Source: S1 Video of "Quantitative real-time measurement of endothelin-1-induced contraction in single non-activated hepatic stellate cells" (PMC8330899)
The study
The authors isolate hepatic stellate cells from male ddY mice, seed them on soft collagen gel containing 2.0-µm fluorescent latex beads, and track the beads around a single cell to measure its mechanical response to drugs. Cells kept in culture for about one day are used as non-activated cells.

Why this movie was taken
It is an example recording of the bead assay with one non-activated cell treated with 10 nM endothelin-1 (ET-1). White spots are the beads (excited at 480 nm, emission 550 nm); their displacement reports deformation of the gel. The cell itself is not labelled in this channel; the yellow circle marks its position. The red "1" is not explained. Single panel, widefield-type fluorescence view; 315 frames, about 5.5 s apart by the printed clock (0 to 28 min 34 s); the paper states recording at 0.2 Hz. Scale bar 100 µm. The exact moment of ET-1 addition is not marked in the frames shown.

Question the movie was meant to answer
Do the beads around the cell change position after ET-1, and if so in which direction, how far from the cell and over what time?

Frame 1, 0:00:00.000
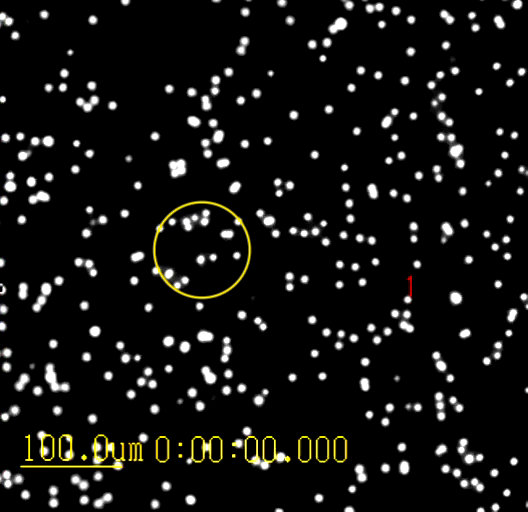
A single hepatic stellate cell, the liver's vitamin A-storing pericyte, sits unlabelled within the circled region on soft collagen, and its mechanical behaviour can be read only through the gel it grips. In the liver, stellate cells wrap the sinusoids and are thought to help set their calibre, most strongly once injury has turned them into myofibroblasts. After about one day in culture this cell counts as non-activated, so it probably has few stress fibres and small adhesions.

In stellate cells and other contractile cells, endothelin-1 acts mainly through ETA receptors: Gq signalling raises calcium and activates myosin light-chain kinase, while Rho kinase restrains myosin phosphatase. The resulting actomyosin tension passes through integrins to collagen. Contraction should draw beads toward the cell; relaxation should let them recoil outward. The experiment asks whether a non-activated cell responds to 10 nM ET-1 in either way.

For now the gel provides a reference state: beads lie beneath and around the cell and well over 100 µm beyond it, singly or in clumps, with no obvious gathering around the cell. Their uneven scatter probably reflects how they settled in the gel. One frame cannot reveal resting tension, because the unstrained bead positions are unknown.

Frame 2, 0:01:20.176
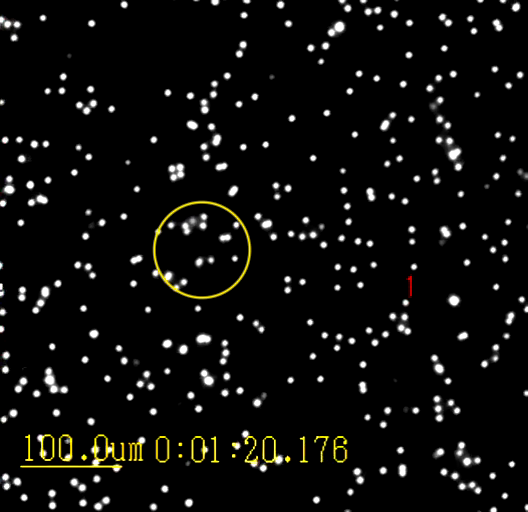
The stellate cell shows no clear contraction or relaxation yet. Beads beneath it and those well over 100 µm away have shifted together by about 3–4 µm, in nearly the same direction on opposite sides of the cell. Contraction would pull opposite sides inward and weaken with distance, so this common shift is more likely whole-gel or stage drift, perhaps after a disturbance such as adding solution. Bead-to-bead differences are about 1 µm or less. Beads above and below the cell may have come very slightly closer, but a similar gradient runs across the field, so I would not credit it to the cell.

One bead within the circle has blurred, but so have distant ones: a focal change explains this without local gel deformation. Slow or weak actomyosin tension could still be building below detection. If ET-1 is already present, its calcium signal probably precedes any measurable gel strain; the addition time is unknown, so silence here does not show unresponsiveness.

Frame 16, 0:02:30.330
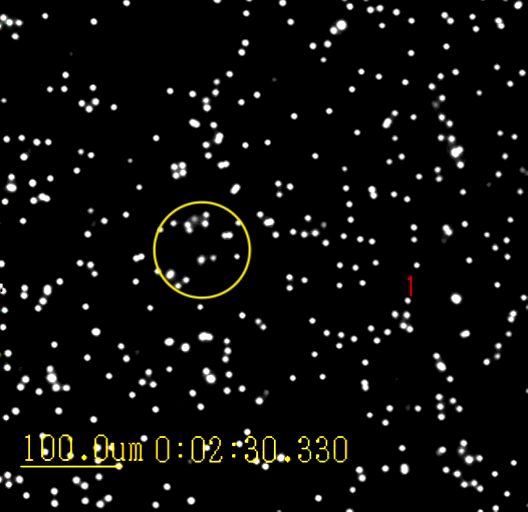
The stellate cell still exerts no detectable change in pull on its collagen. Beads beneath it, beads just outside it and beads more than 100 µm away all moved about 3 µm in the same direction, and their spacing held to within about 0.5 µm. A contracting cell would draw opposite sides inward, and a relaxing one would let them spread. A common translation does neither, so the gel or stage has again drifted as a block. Most of the shift came in roughly the first 25 seconds and then slowed, as a dish settling after a disturbance would.

The faint closing of beads above and below the cell noted earlier has not grown, which weakens any reading of it as early contraction.

Net traction therefore appears steady over this minute, whether ET-1 has not yet arrived, its signalling has not yet raised force, or this non-activated cell has too little contractile machinery to strain the gel measurably. The beads cannot separate these possibilities.

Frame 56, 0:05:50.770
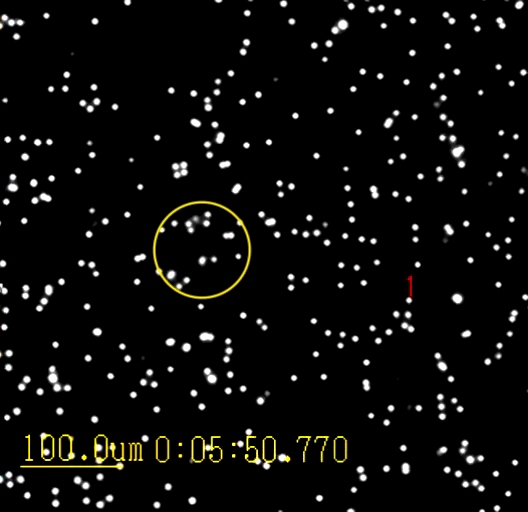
The stellate cell still shows no coordinated contraction or relaxation over these three minutes. Beads around it and more than 100 µm away share a small wander that goes back and forth, with a net shift of only about 1 µm. This suits residual stage or gel motion after the earlier, larger drift settled.

One local difference deserves watching. Two beads near the middle of the cell's marked position moved about 1 µm relative to beads just outside, mainly in the last minute or so. Beads on opposite sides do not close toward the cell, and the shift is near the limit of measurement, so it does not yet establish traction. It could be a small rearrangement of actomyosin tension or adhesions, or a slight focal change.

If ET-1 is already bound, its calcium and Rho-kinase signals may not yet have produced enough myosin force to strain the surrounding collagen. Without the addition time, I cannot tell a delay from a weak response.

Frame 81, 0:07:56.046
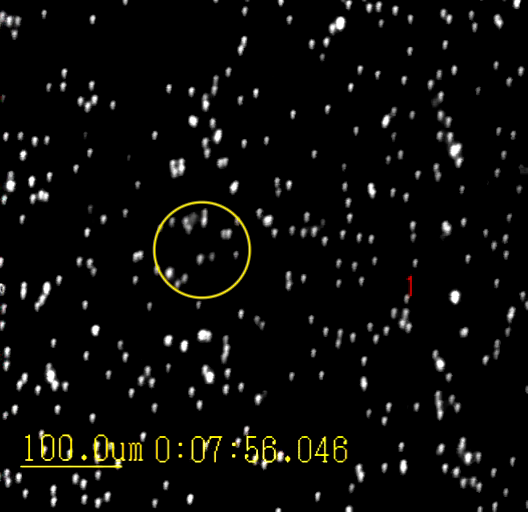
The stellate cell holds its collagen steadily for nearly all of this interval: up to 7 min 51 s, beads beneath it and around it keep their spacing. The roughly 1 µm local shift near the middle of the cell did not grow, and one of the two beads moved most of the way back, which weakens the idea that it began a contraction.

By 7 min 56 s the whole preparation has been disturbed. Beads under the cell and far from it are dimmer, smeared along the same axis and displaced together by about 2 µm since the recorded time point 5 s before. One cell's actomyosin pull would converge on the cell and fade with distance, so this is bulk movement of the gel or stage, perhaps with a slight focus change.

A jolt like this would fit solution being added. If it marks ET-1 delivery, which is a guess, the earlier stillness is resting baseline rather than a delayed or absent response, and receptor signalling would only now be starting. The smear prevents any reading of local strain at this moment.

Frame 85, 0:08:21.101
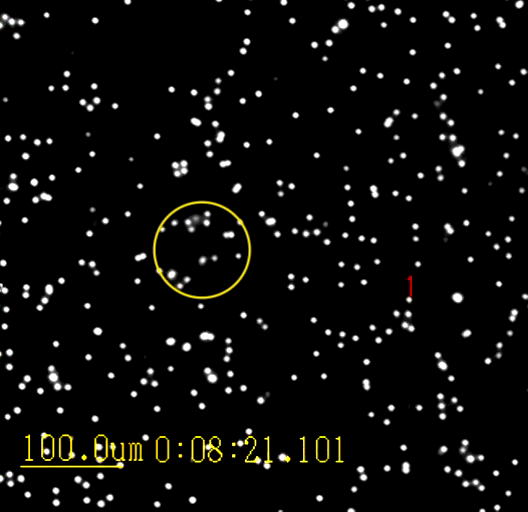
The stellate cell shows no contraction or relaxation in the roughly 25 seconds after the jolt. The beads sharpen by the next recorded time point, about 5 s later, and most of the displacement is already undone: beads beneath the cell, around it and more than 100 µm away have all moved back together by about 2 µm, followed by about 1 µm more by 8 min 21 s. Beads on opposite sides neither converge nor spread, and the spacing under the cell holds to within about 0.5 µm. This supports a brief bulk movement of the gel or stage that largely reversed, with no lasting local distortion of the collagen.

The restored sharpness makes this a usable new reference for later strain. If the jolt was the ET-1 addition, still a guess, the peptide may not have fully mixed. In other contractile cells, receptor-driven calcium can rise within seconds, but myosin phosphorylation and force transfer through adhesions often take tens of seconds to minutes. Steady traction now therefore does not exclude a response.

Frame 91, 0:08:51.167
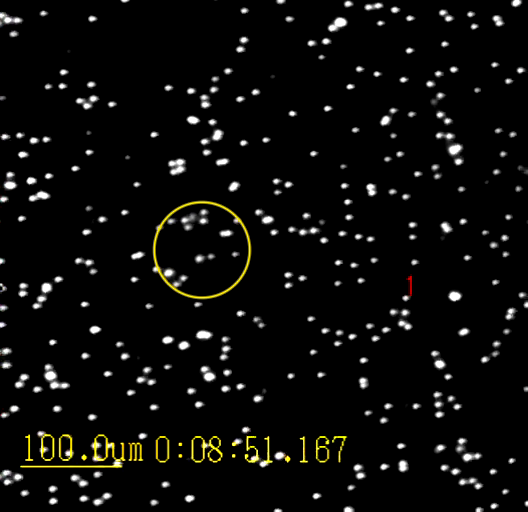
The stellate cell keeps its grip on the collagen steady until at least 8 min 46 s, 50 seconds after the first jolt. Beads beneath it and on its opposite sides neither converge nor spread by a measurable amount. If ET-1 was already reaching its receptors, any calcium rise and myosin phosphorylation had not yet become extra traction that the gel could report.

At 8 min 51 s a second disturbance strikes. Beads under the cell and more than 100 µm away are smeared along one axis and displaced together by about 3 µm. A cell's pull would point inward and fade with distance, so the gel or stage has again moved as a block; the smear hides strain below about 1 µm.

This second jolt weakens my guess that the first one marked ET-1 delivery. Either could be the addition, or both could be parts of one handling step such as exchanging the solution. The clock for the cell's response therefore remains uncertain by about a minute.

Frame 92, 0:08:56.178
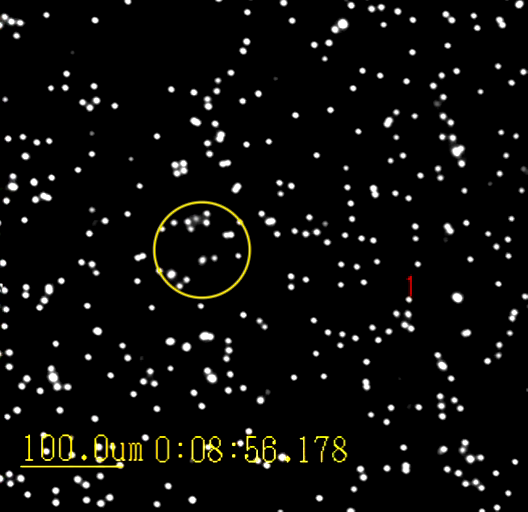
The stellate cell has come through the second jolt without any measurable change in its pull on the collagen. Five seconds later the beads are sharp and round again, and those beneath the cell, on its opposite sides and more than 100 µm away have all moved back together by about 3.5 µm, to within about 0.5 µm of where they lay before the jolt. Their spacing under the cell is unchanged to within about 0.5 µm. The gel or stage was therefore knocked aside as a block and returned, and the smear was motion during exposure, not local strain.

The cell's attachments probably also survived: losing its grip would release any resting tension and let nearby beads recoil outward, unless that tension is too small to detect.

If either jolt delivered ET-1, receptor and calcium signalling could already be under way, but myosin force usually builds over tens of seconds to minutes. This frame is thus a cleaner reference for later strain than the smeared one, not evidence against a response.

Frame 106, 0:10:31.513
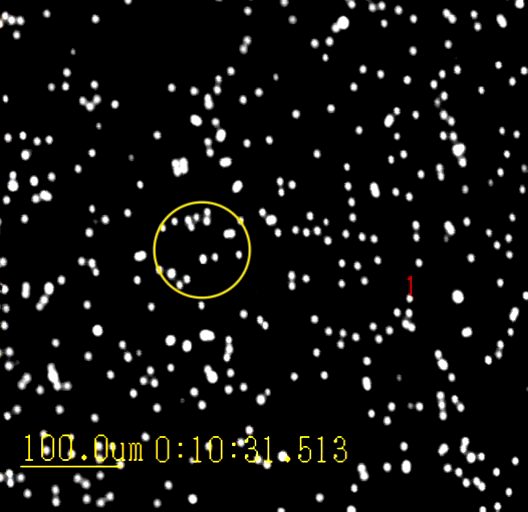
The stellate cell still shows no measurable contraction or relaxation. Through 10 min 11 s, over a minute after the second jolt, beads beneath it and on all sides keep their spacing and only wander together by 1–1.5 µm. The resting grip on collagen therefore seems unchanged, or too weak for the gel to report.

By 10 min 31 s the spacing across the cell still holds, but bead images have become broader and slightly stretched along one axis throughout the field. One blurred bead within the cell's marked area is now sharp, and faint beads far away have sharpened too. The focal plane has therefore probably changed during a small bulk movement; this is not evidence that the cell lifted or pressed its own patch of gel.

The recording also loses its steady 5 s rhythm here: after 9 min 56 s the next time points come at 10 min 11 s and 10 min 31 s. Pauses together with a focus change suggest handling, so this is at least as good a candidate for ET-1 addition as the two jolts, though still a guess. If either jolt delivered ET-1, the quiet minute argues against a rapid, strong contraction, though not a slower one.

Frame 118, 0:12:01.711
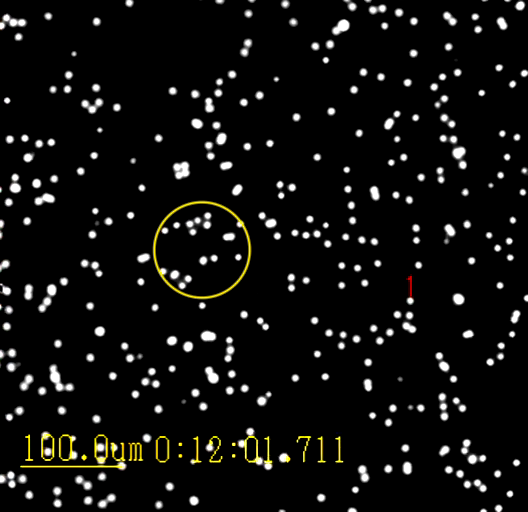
The stellate cell has begun to contract, pulling its collagen inward from all sides. After removing a common drift of about 3 µm, beads beside, above and below the cell all move toward it. Pairs across it close by roughly 3–4 µm over about 130–140 µm. The pull is strongest under and next to the cell, at nearly 2 µm per side, and fades to about 1 µm or less beyond 120 µm. Drift or focus change would not converge like this.

The start is abrupt: nothing measurable happens until about 11 min 32 s, inward motion emerges near 11 min 37 s, and most of the displacement is gained in the next 20 seconds before it begins to slow. Near and far beads start together within about 5–10 s, as expected if the gel passes on force at once. A rapid rise like this fits a calcium-triggered step in myosin phosphorylation, with Rho kinase probably assisting, though neither is seen here. A non-activated cell can therefore strain soft collagen measurably, which weakens my earlier suggestion that its machinery might be too weak.

After 10 min 31 s the recording pauses again, until 11 min 06 s. If ET-1 arrived during these interrupted minutes, between 9 min 56 s and 11 min 06 s, the lag is roughly 30–100 seconds; if at an earlier jolt, nearly 3 to nearly 4 minutes.

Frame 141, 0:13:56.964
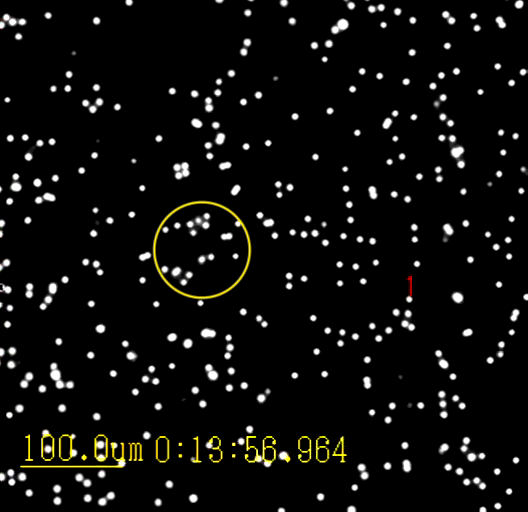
The stellate cell keeps contracting and holds the tension it has gained, though it now shortens more slowly. With the shared drift of 1–2 µm removed, beads on all sides still move inward. Pairs across the cell close by about 3.5–4 µm in one direction and just over 3 µm in the other, now over nearly two minutes; a similar closing at the start took only about 25 seconds. Inward motion fades to about 1 µm per side beyond 130 µm, so distant collagen is being drawn in as well.

Beads beneath the cell also draw together, by about 3–3.5 µm, so the collagen under its body is being compressed as well as the gel around it. Nothing recoils outward, so adhesions are probably holding.

This suits sustained myosin activity, perhaps with Rho kinase restraining myosin phosphatase after an early calcium rise. The slowing could reflect stiffer gel resistance or signalling nearing a plateau; beads cannot tell which. One bead under the cell has blurred, but distant beads have dimmed too, so focus could explain it.

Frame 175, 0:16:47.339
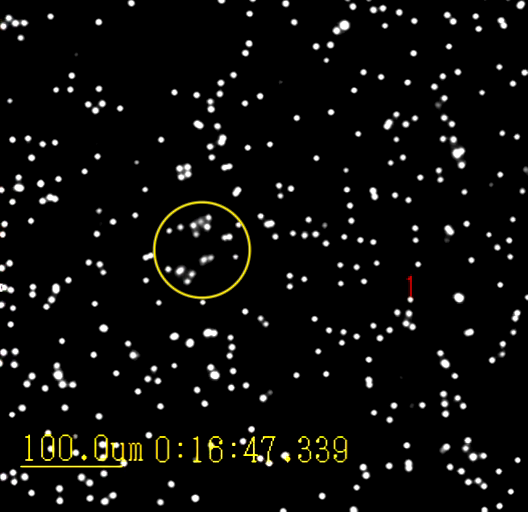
The stellate cell is still contracting slowly, with no sign of relaxation. After removing a shared drift of about 2 µm, beads on all sides again move inward: pairs across the cell close by about 2.5–3 µm in one direction and 2 µm in the other over nearly three minutes. That is a lower rate than in the previous interval, consistent with cell force approaching balance with the strained collagen.

Strain is greatest beneath the cell. Beads toward one side shift inward by about 3–4 µm relative to those opposite, and two central beads now nearly touch. Several here blur progressively while beads just outside stay sharp. I earlier allowed that focus alone could explain such blurring; its confinement now favours local vertical deformation, although fainter distant beads show some focal drift too. The cell is probably wrinkling, lifting or pressing the gel as it shortens, but the direction cannot be told.

Sustained myosin activity, probably supported by Rho kinase, would fit this hold better than a brief calcium spike alone.

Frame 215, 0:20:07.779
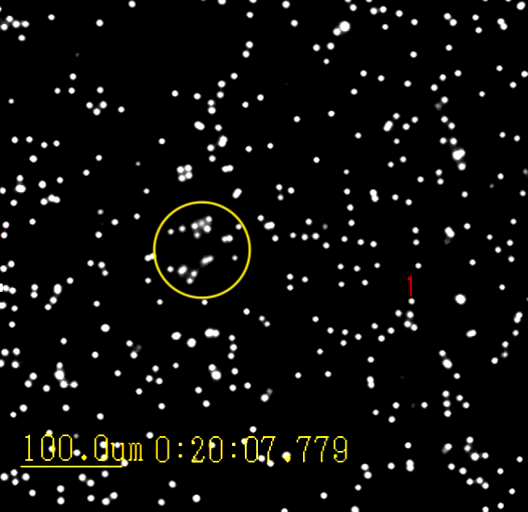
The stellate cell keeps tightening its hold on the collagen, but more slowly than before, and shows no relaxation. Allowing for a shared drift of about 1–2 µm, beads just outside the cell close by roughly 2 µm across one axis and about 1 µm across the other in over three minutes. The second closing is nearly matched in distant gel, so the cell's share of it is less certain.

The clearest contraction is beneath the cell, where beads toward opposite sides draw together by about 2 µm across a shorter span. Adhesions therefore probably still carry actomyosin tension into the gel. The slowing suits traction nearing balance with collagen resistance; maintained myosin phosphorylation, with Rho kinase support, could hold it there.

Blurring beneath the cell worsens until about 17 min 50 s, then partly clears while inward strain persists. Some beads outside dim and recover with it, so focal drift contributed. Beads under the cell nevertheless stay less sharp than those just outside, so some local vertical deformation remains possible.

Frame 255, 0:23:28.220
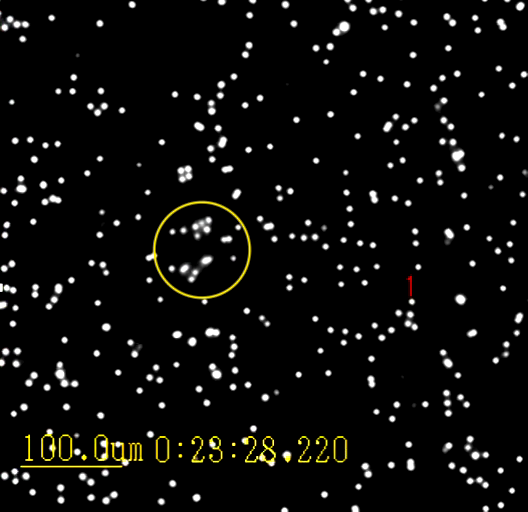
The stellate cell is still tightening its grip on the collagen, slowly and without relaxing, nearly 12 minutes after inward movement became clear. Just outside it, beads on opposite sides close by about 2 µm along one axis and 1–1.5 µm along the other, although much of this also runs through distant gel. Beneath the cell the closing is about 2–2.5 µm, so actomyosin tension is probably still passing through intact adhesions.

These amounts are close to those of the previous three minutes. My suggestion that force was nearing balance with the gel was therefore premature: the cell is creeping inward at a low rate. Sustained myosin phosphorylation, gradual yielding of collagen under steady force, or both could do this.

Beads beneath the cell blur again, most around 22 min 23 s, when some outside also dim, so focus contributes. One faint bead about 150 µm away wanders several micrometres while its neighbours stay put; it is probably loosely held, and does not report cell traction.

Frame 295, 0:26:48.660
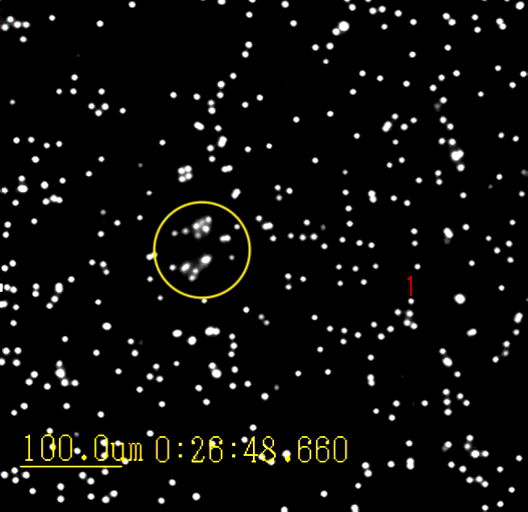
The stellate cell is still contracting slowly against its collagen and shows no relaxation, about 15 minutes after inward movement became clear. Its pull has become more one-directional: with a shared drift of under 1 µm removed, beads just outside it close by about 2 µm along one axis, but by only about 1 µm along the other. Distant beads along the stronger axis also close, by roughly 1–1.5 µm. This could be the cell's pull carried far through fibrous collagen, or slow gel shrinkage or pull from other cells.

The cell's own share is clearest beneath it, where beads from opposite sides converge by about 2.5–3.5 µm along the stronger axis and only about 0.5 µm across it. The cell may be shortening along a main axis of stress fibres or processes, which this channel cannot show. Sustained myosin activity with adhesions intact, gel creep under steady load, or both would fit.

Bead clusters beneath the cell grow hazier while most beads outside stay sharp, so local vertical deformation regains some support, although a few outside dim too. The loosely held bead wanders again.

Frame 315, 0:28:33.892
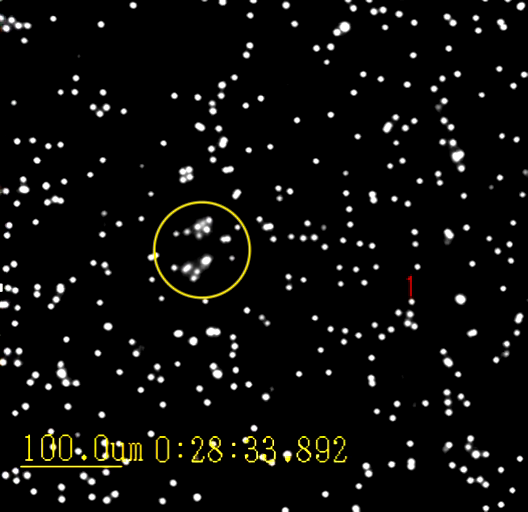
The stellate cell is still contracting slowly when the recording ends, with no sign of relaxation about 17 minutes after inward movement became clear. With a shared drift of about 1 µm removed, beads beneath it close by about 1.5 µm along the stronger axis in 1 min 45 s. Beads just outside close by about 1 µm, and along the other axis by 0.5 µm or less, near the limit of measurement. The rate beneath the cell matches the previous interval, so no plateau is reached.

Adhesions evidently still transmit force. Sustained myosin phosphorylation, probably with Rho kinase support, could maintain it; collagen creeping under constant tension could add movement without added force. Haze beneath the cell persists but does not clearly grow, so vertical deformation remains unresolved.

The movie thus shows slow, lasting contraction by a non-activated cell, strongest beneath it and weaker with distance. Linking it to ET-1 needs the addition time and an untreated control. The loose bead again wanders and dims, unrelated to traction.

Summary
A hepatic stellate cell grips collagen through integrin adhesions, so actomyosin tension can be read from beads in the gel. ET-1 is known in such cells to raise calcium and activate Rho kinase, both favouring myosin phosphorylation; neither was imaged.

Until about 11 min 32 s the cell's traction was steady. Beads moved mostly as a block, with brief jolts at 7 min 56 s and 8 min 51 s that sprang back within seconds. Between 9 min 56 s and 11 min 06 s the recording was irregular and focus changed. At about 11 min 37 s the cell began to contract abruptly, drawing beads inward from all sides. Collagen under it shortened at roughly 10% per minute for the first 25 seconds, and at about 1% per minute from 17 min on, until 28 min 34 s. In the last five minutes shortening was mainly along one axis. Nothing recoiled, so adhesions probably held.

Between 10 min 31 s and the end, some beads beneath opposite sides of the cell closed from roughly 79 to 58 µm. Beads just outside closed by about 16 µm along one axis and 12 µm along the other. This non-activated cell therefore has working contractile machinery.

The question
Partly answered. The beads clearly change position, toward the cell, as expected for contraction. With common drift removed, each side moves inward by roughly 6–9 µm just outside the cell, 5–7 µm at 130–200 µm and about 4–5 µm at 200–320 µm. Inward motion emerges near 11 min 37 s, is clear at 12 min 02 s and continues for about 17 minutes without relaxation; along the stronger axis it has not reached a plateau. Frames at 11 min 12 s, 12 min 02 s and 28 min 34 s show it best.

The addition time is unmarked. If ET-1 went in during the irregular recording, a guess, the lag was about 30–100 seconds. One cell without an untreated control cannot prove that ET-1 caused it.

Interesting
1. Collagen carries displacement far and unevenly: beads 130–200 µm away moved about 60–90% as much as those beside the cell. A band running through the cell along its stronger axis, to both sides of the field, narrowed by about 5–12%, and on one side this exceeds what a simple central pull predicts. The pattern is fairly certain, its source is not. Single fibroblasts deform collagen over more than 1 mm [PMC6478854], and models predict dense bands reaching from contracting cells toward neighbours [PMC11244807], so an unseen neighbour could contribute. Map all cells, image the fibres, and compare cell-free gel and an isolated cell.

2. After a fast start the cell keeps drawing collagen inward. A calcium-driven burst followed by Rho-kinase-sustained myosin activity could do this, or a burst followed by gel creep under constant force. The two phases are certain, the mechanism unknown. Wash out ET-1, or add an ETA blocker or Rho-kinase inhibitor, then detach the cell: elastic strain should recoil, permanent remodelling should not. Calcium imaging and phospho-myosin staining over time would help.

3. Beads beneath the cell crowd together and become hazy while most outside stay sharp. The cell may buckle, lift or press its collagen as it shortens. Confidence is moderate: focus also drifts, but from about 16 min the beads under the cell stay less sharp than those around it. Confocal stacks with a membrane label and three-dimensional bead tracking would test it.

